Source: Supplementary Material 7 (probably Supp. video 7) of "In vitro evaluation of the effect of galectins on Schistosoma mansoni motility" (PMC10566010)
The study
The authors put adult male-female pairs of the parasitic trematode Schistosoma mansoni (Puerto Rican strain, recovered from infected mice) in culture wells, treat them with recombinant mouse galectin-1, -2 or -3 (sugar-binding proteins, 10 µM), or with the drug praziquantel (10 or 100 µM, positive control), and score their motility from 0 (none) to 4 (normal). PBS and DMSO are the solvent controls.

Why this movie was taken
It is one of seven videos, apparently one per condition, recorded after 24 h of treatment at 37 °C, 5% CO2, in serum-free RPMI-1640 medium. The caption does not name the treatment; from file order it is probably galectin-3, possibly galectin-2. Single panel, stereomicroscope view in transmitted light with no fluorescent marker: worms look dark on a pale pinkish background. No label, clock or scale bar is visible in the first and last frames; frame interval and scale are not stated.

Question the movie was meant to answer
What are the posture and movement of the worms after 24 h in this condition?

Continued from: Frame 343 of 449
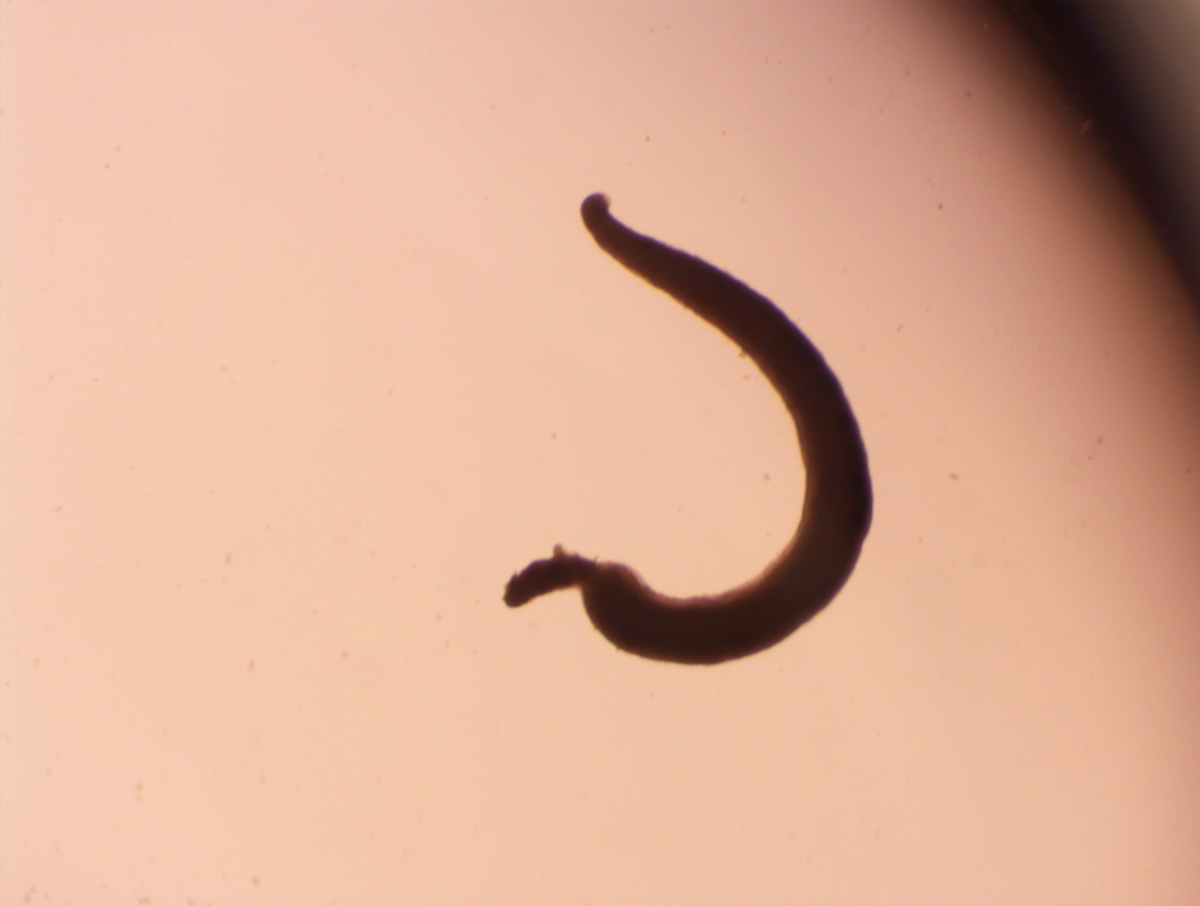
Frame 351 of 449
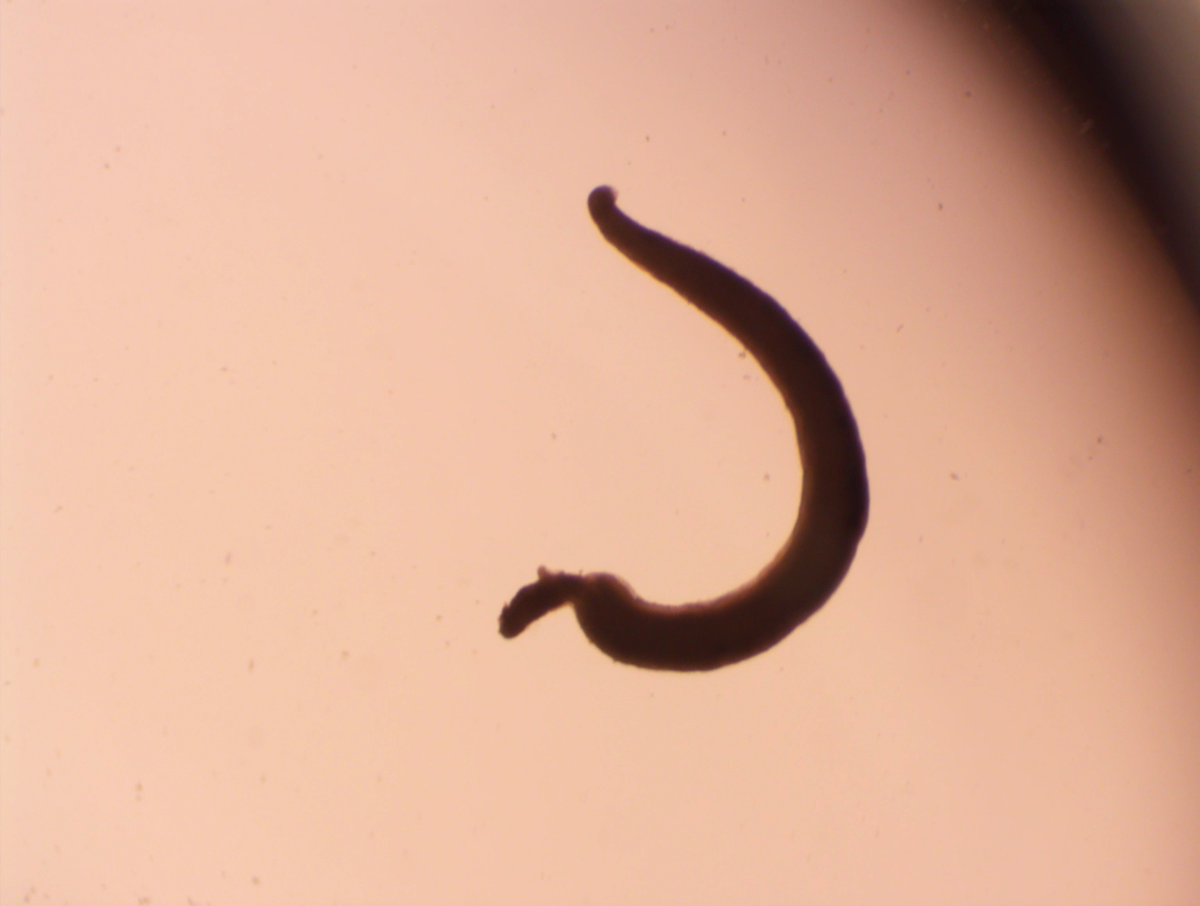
The worm's second uncurling stroke is now in full swing. The gap between tail and forebody widens by about 10% in only eight frames, at a fairly even pace and faster than the opening that ended the last interval. This approaches the quickest phase of the first uncurling, so the stroke is being repeated at similar vigour rather than fading, although uneven frame timing could affect the comparison.

The forebody tip travels more than twice as far as the tail tip. The front trunk carries much of that swing, but the forebody also turns clearly outward at its junction, more than in most earlier steps. The mid-trunk edges slightly inward while nearby specks stay still.

Inner-side longitudinal muscle is probably releasing quickly, with outer-side muscle pulling at the front. Elastic recoil from the tight curl could add to it, but recoil alone should slow as the bend relaxes. The probable ventral sucker shows no grip, and the worm still does not travel.

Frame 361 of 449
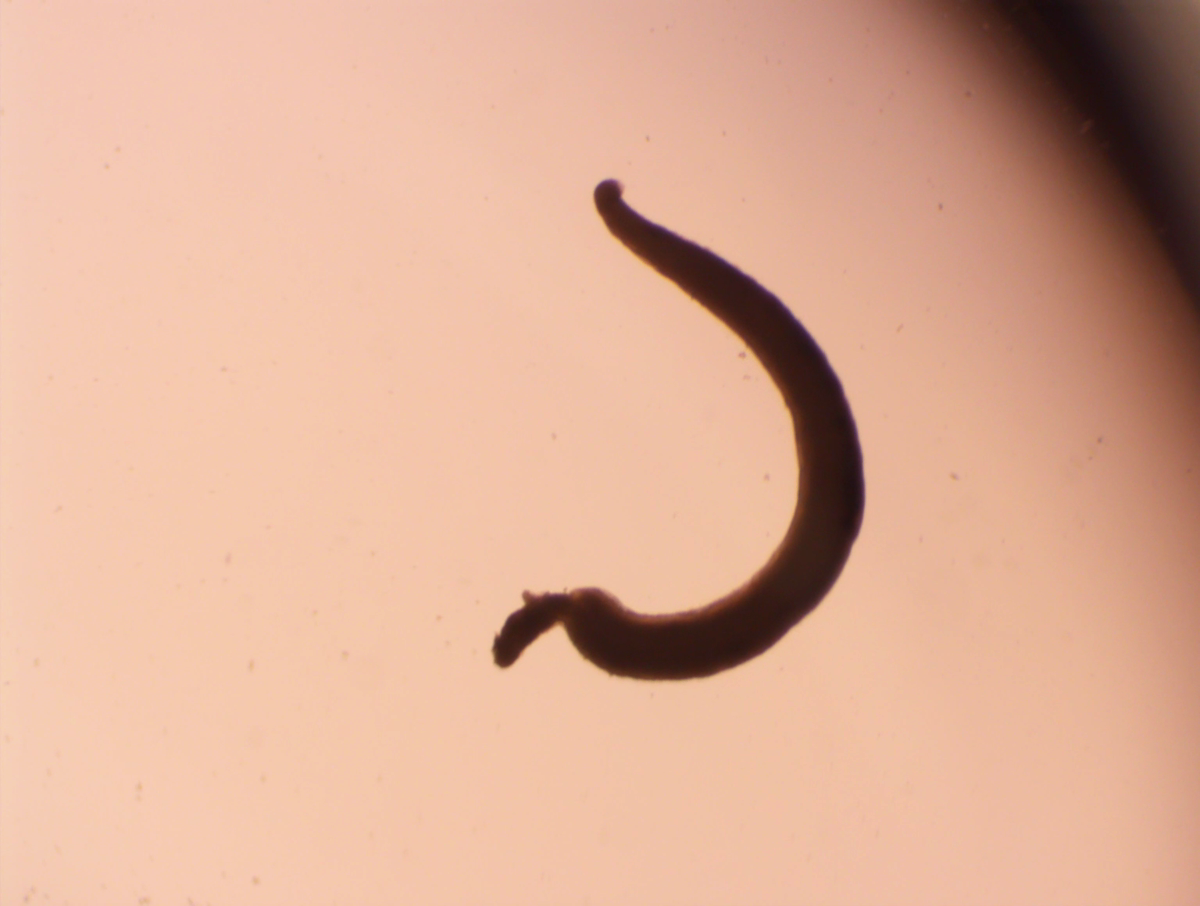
The worm keeps uncurling, and the second stroke is well sustained, though slightly slower. The gap between tail and forebody widens by about 9% over ten frames at a fairly even pace. It has now regained somewhat more than half of the range between its tightest and widest postures.

The forebody tip travels about two and a half times as far as the tail tip. The trunk straightens in its front half and carries much of that swing, while the forebody turns a further five degrees or so outward at its junction. The mid-trunk edges slightly inward and nearby specks stay still. If the small projection is the ventral sucker, the inside of the C is ventral, so this outward turn would be dorsal flexion. The extra turn hints at separate dorsal longitudinal muscle shortening there, beyond ventral muscle release and elastic recoil along the trunk, although slight rolling could contribute.

The probable sucker is simply carried along without gripping, and trunk thickness is unchanged, so bending control persists without crawling.

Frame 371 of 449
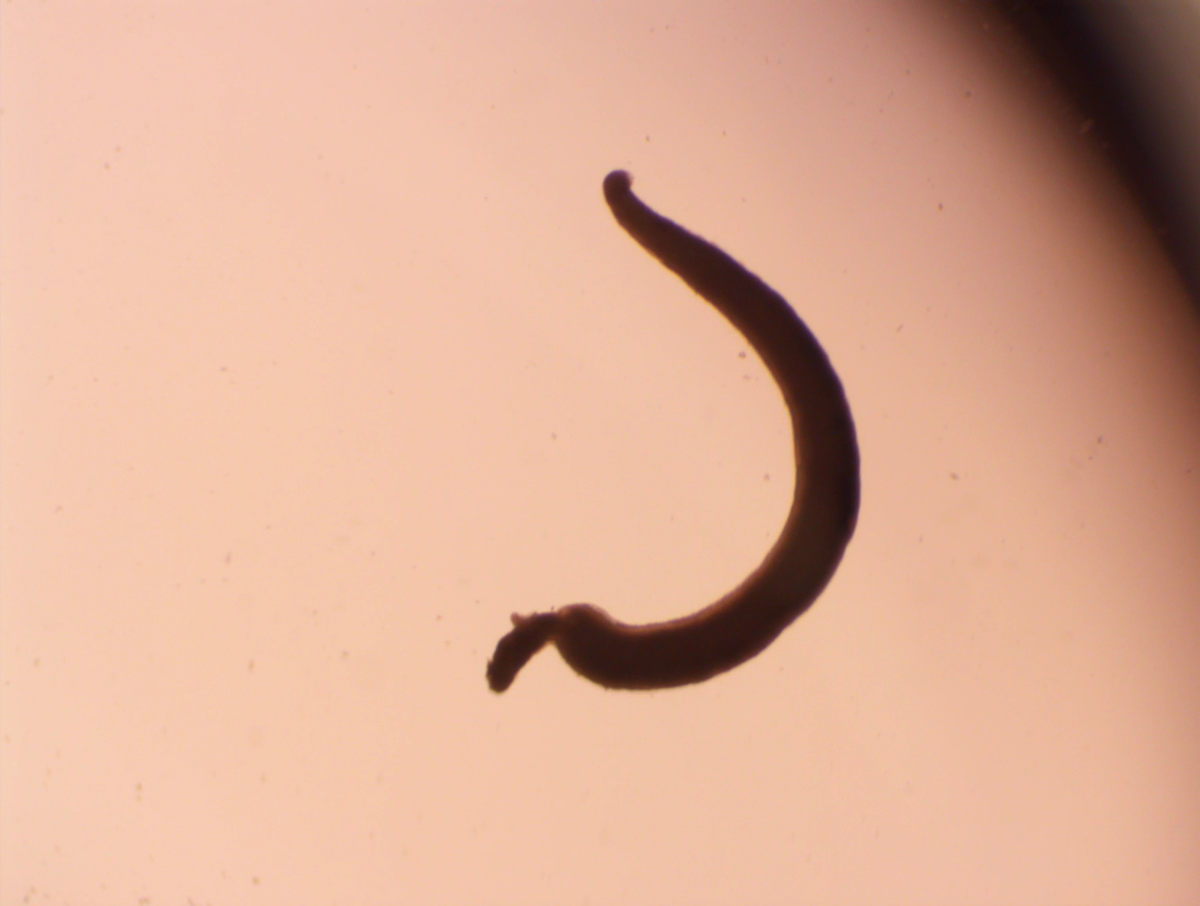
The worm is still uncurling, with the front half of the trunk now doing all of the bending. The gap between tail and forebody widens by about 8% over ten frames, only slightly more slowly than in the last step. The forebody tip travels somewhat less than twice as far as the tail tip, down from two and a half times, while the mid-trunk edges slightly inward and nearby specks stay still. The worm has regained about 70% of the range between its tightest and widest postures.

The front trunk turns outward by about six degrees and carries the forebody through the same angle, so the separate outward turn at the junction has stopped. That, rather than any straightening of the hind trunk, explains why the forebody leads the tail by less. Ventral longitudinal muscle is probably releasing between about a fifth and a half of the way back. The gentle slowing also fits elastic recoil running down, so this interval alone cannot separate them. The probable sucker does not grip, and the worm bends in place.

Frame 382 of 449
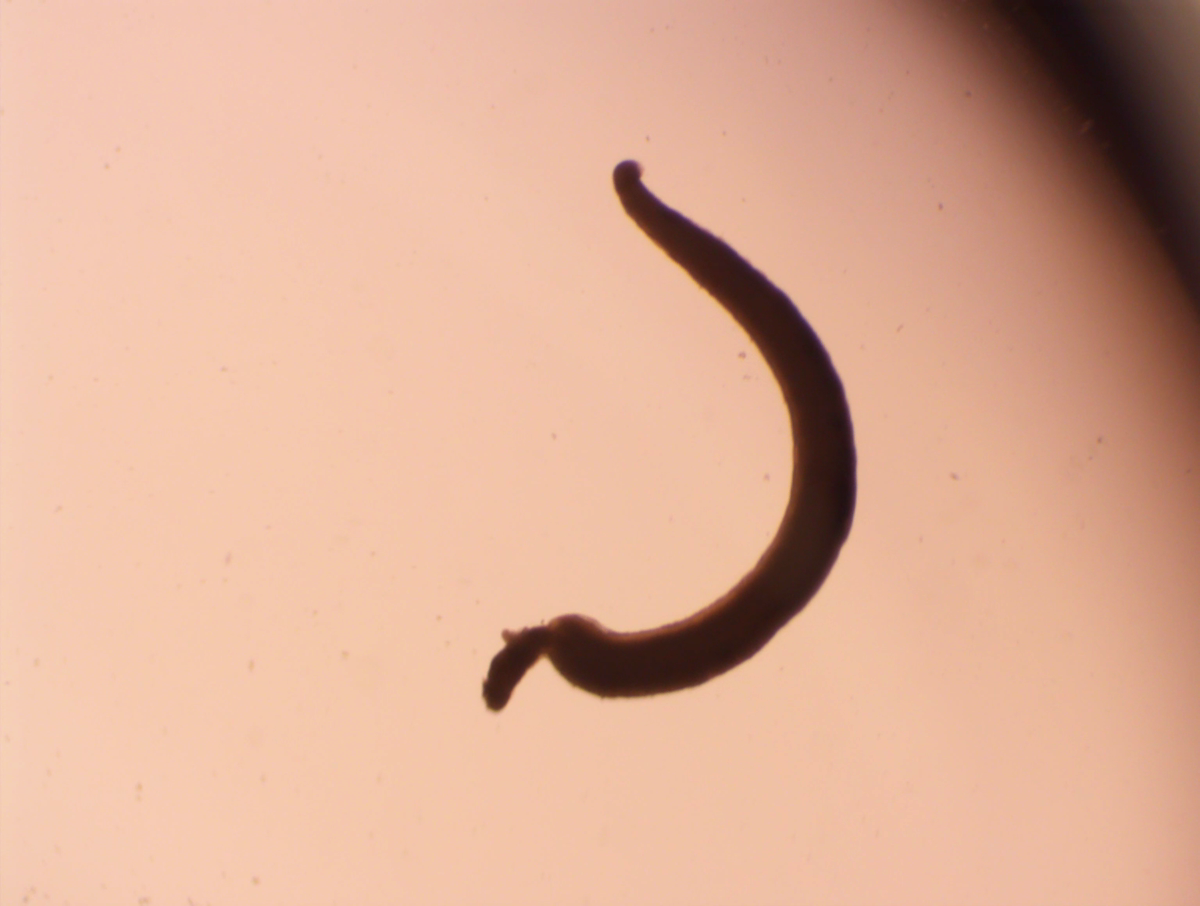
The worm brings its second uncurling stroke almost to a halt in a wide, open C. The gap between tail and forebody widens by about 6%, but most of that comes within the first two to four frames. The front end then holds nearly still while the tail creeps slightly outward. The worm has regained about 85% of the range between its tightest and widest postures.

The forebody tip travels only slightly farther than the tail tip, and the forebody again keeps its angle on the front trunk. This abrupt slowing fits ventral and dorsal longitudinal muscle reaching balanced tone better than gradually fading recoil, although uneven frame timing could sharpen the stop.

It resembles the earlier lull at frame 109 and the slow creep that followed the quick opening at frame 113, so a pause does not by itself mean motility has ended. The probable sucker still does not grip.

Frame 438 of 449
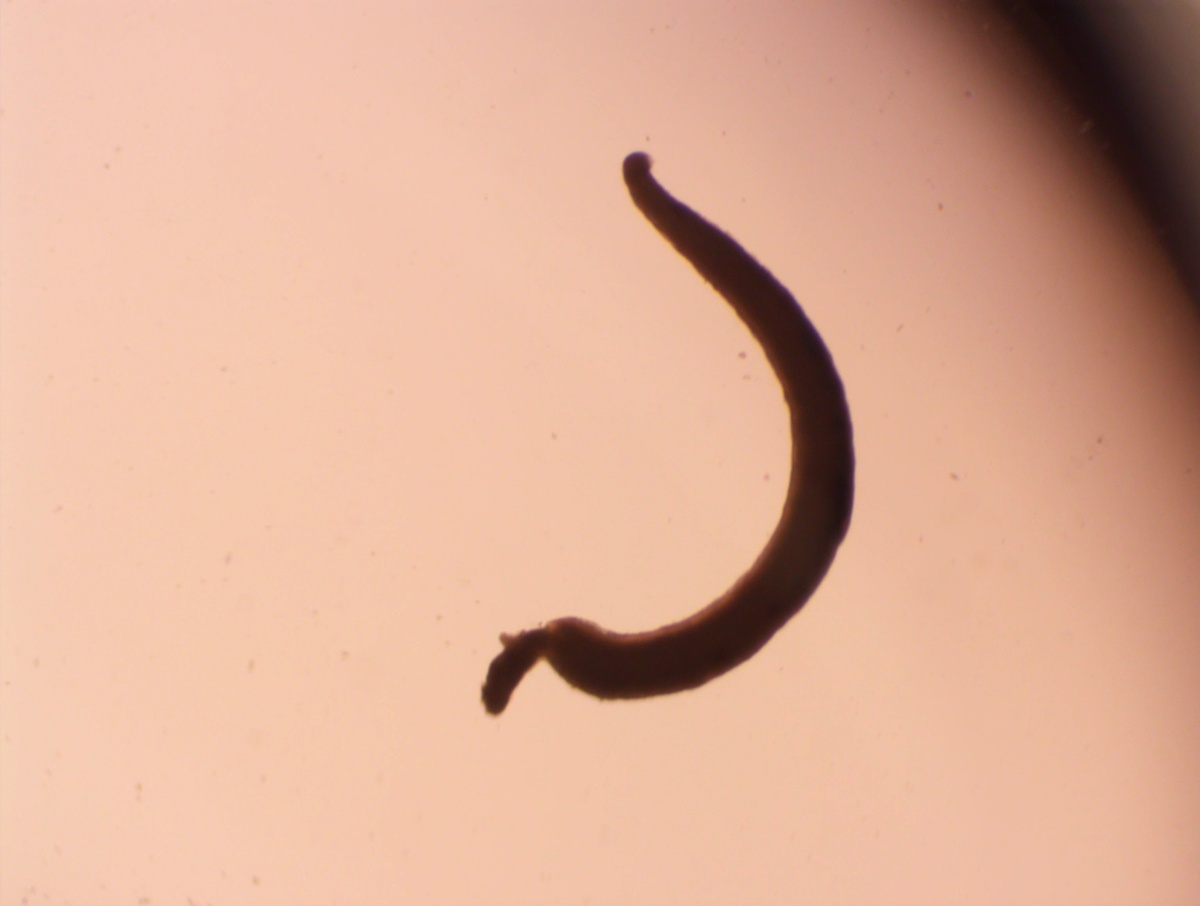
The worm settles into its second wide, open hold. The gap between tail and forebody widens by about 4% up to around frame 410, then narrows by about 1%. The tail tip finishes two to three times as far from its start as the forebody tip, but the hind trunk keeps its curve. The last opening, of only a few degrees, lies just ahead of mid-body and in the forebody, and the front trunk then starts to bend back very slightly. Residual ventral longitudinal muscle tone is probably easing near mid-body, which swings the hind body outward.

The hold is close to the posture of the first one, though about 2–3% short of its widest point near frame 158. Returning to nearly the same shape suggests a preferred balance of dorsal and ventral muscle tone, or a passive resting shape that both uncurling strokes end in. The forebody makes only a slight outward shift and partial return, too small to interpret, so this hold alone gives little evidence of neural drive.

The full open-and-close cycle and the second opening before it still argue against paralysis. The worm neither grips nor crawls, but this clip alone cannot tie that to a galectin.

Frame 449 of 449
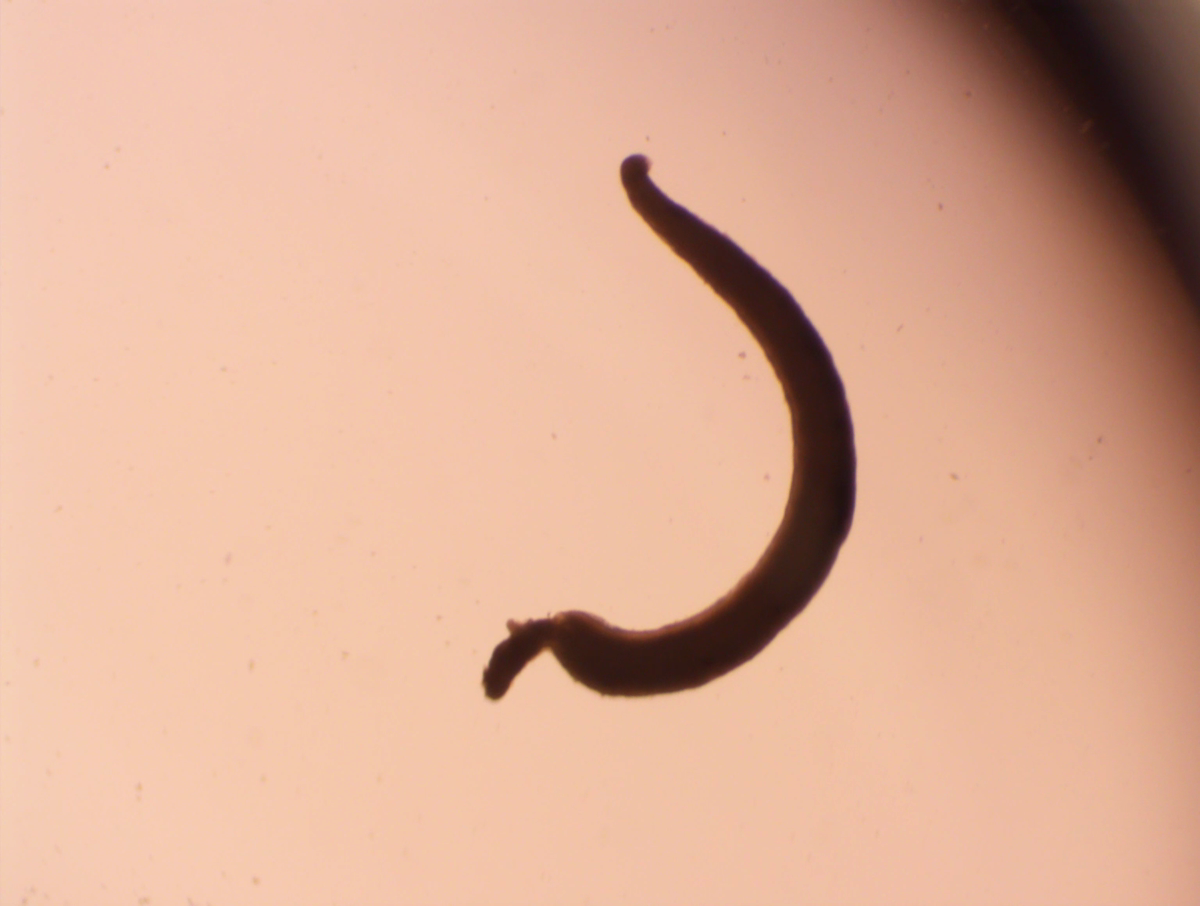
The worm leaves its wide, open hold and begins to curl again, front end first. After the first few frames the forebody tip moves inward fairly steadily, four to five times as far as the tail tip, narrowing the gap between them by roughly 3% in 11 frames while nearby specks stay still. The forebody turns inward by about six degrees, more than half of it carried by the front trunk, and the mid-trunk edges barely outward, so this is probably bending rather than drift, although slight tilting could contribute.

Ventral longitudinal muscle is probably shortening near the front, as it did at the start of the last curling stroke. This restores evidence for neural drive that the hold alone lacked. The clip ends too soon to show whether another full cycle follows or only a brief nod.

Overall, after 24 h this worm bends slowly and repeatedly in place, without visible grip or crawling: persistent, gentle motility, not paralysis or fixed contracture. The clip by itself cannot show whether a galectin sets this level.

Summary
The worm, probably an adult male *S. mansoni*, bends slowly in place, swinging between a tight and a wide C. In schistosomes, muscles under the tegument bend the body under nervous control. Here the inner side, probably ventral, seems to shorten to close the C, then release, perhaps with dorsal pull or elastic recoil, to open it. Nearly all trunk bending lies between about a fifth and a half of the way back from the head; the hind trunk keeps its curve and is carried.

After a small opening the worm curls until frame 65, then uncurls in steps to 113 and, more slowly, to its widest C near 158, with a forebody nod on the way. It curls from about 160. From 254 the front trunk straightens again while the bend moves back toward mid-body, so the tight C is held from about 299 to 328. It uncurls quickly to about 375, holds nearly the same wide shape to 438, and starts closing by 449. That makes one full cycle from wide to wide, flanked by parts of others. From tightest to widest, trunk thickness stays steady and the outline lengthens by about 3%, through muscle release or less tilt. The worm never visibly grips or crawls. Real time is unknown.

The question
The movie answers this for one worm. Posture is an open C. Movement is clear: frames 1, 65, 158, 326 and 410 show the ends approaching, separating, approaching and separating again while nearby specks stay still. This is persistent motility, neither paralysis nor fixed contracture.

Five of the paper's other clips help, although their treatments are not labelled. One (Supplementary Material 3) shows a worm locked in a tight coil without movement, as expected of praziquantel, which causes calcium entry and spastic paralysis (PMC6901322). The other four show worms bending. Over 30 frames this worm's outline shifts by a median of about 14% of its area, against 13–22% in those four and 0.1% in the coiled one. If all were filmed at one rate, as their equal lengths suggest, this worm lies toward the lower end of the moving range and is not clearly impaired. A score from 0 to 4 would still be unsafe, and one worm per clip cannot separate a galectin effect from serum-free culture or individual variation.

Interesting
1. The worm's bend travels backward: between frames 254 and about 320 the front trunk opens while bending deepens toward mid-body, and a smaller shift of the same kind precedes frame 65. This probably reflects neighbouring muscle regions driven in sequence, though rolling could add to it. Confidence in the shift is high, in the cause moderate. Tracking curvature in many timed worms, with and without drugs acting on serotonin signalling, which stimulates schistosome movement (PMC3894222), would test it.

2. The worm's two wide holds nearly match, the first reaching slightly wider. This could reflect a passive resting shape or balanced muscle tone; I am confident of the match, not of the cause. Comparing the shape of worms with pharmacologically relaxed muscle would test it.

3. The worm's forebody stays narrow and ragged, and its probable ventral sucker never grips. Damage or poor attachment could contribute to unpairing, but normal anatomy would look similar, and no separate female is evident in the five other clips sampled either, so her absence here says little about treatment. Confidence is low. Electron microscopy, sucker-attachment assays and daily pairing counts against PBS controls would test this.

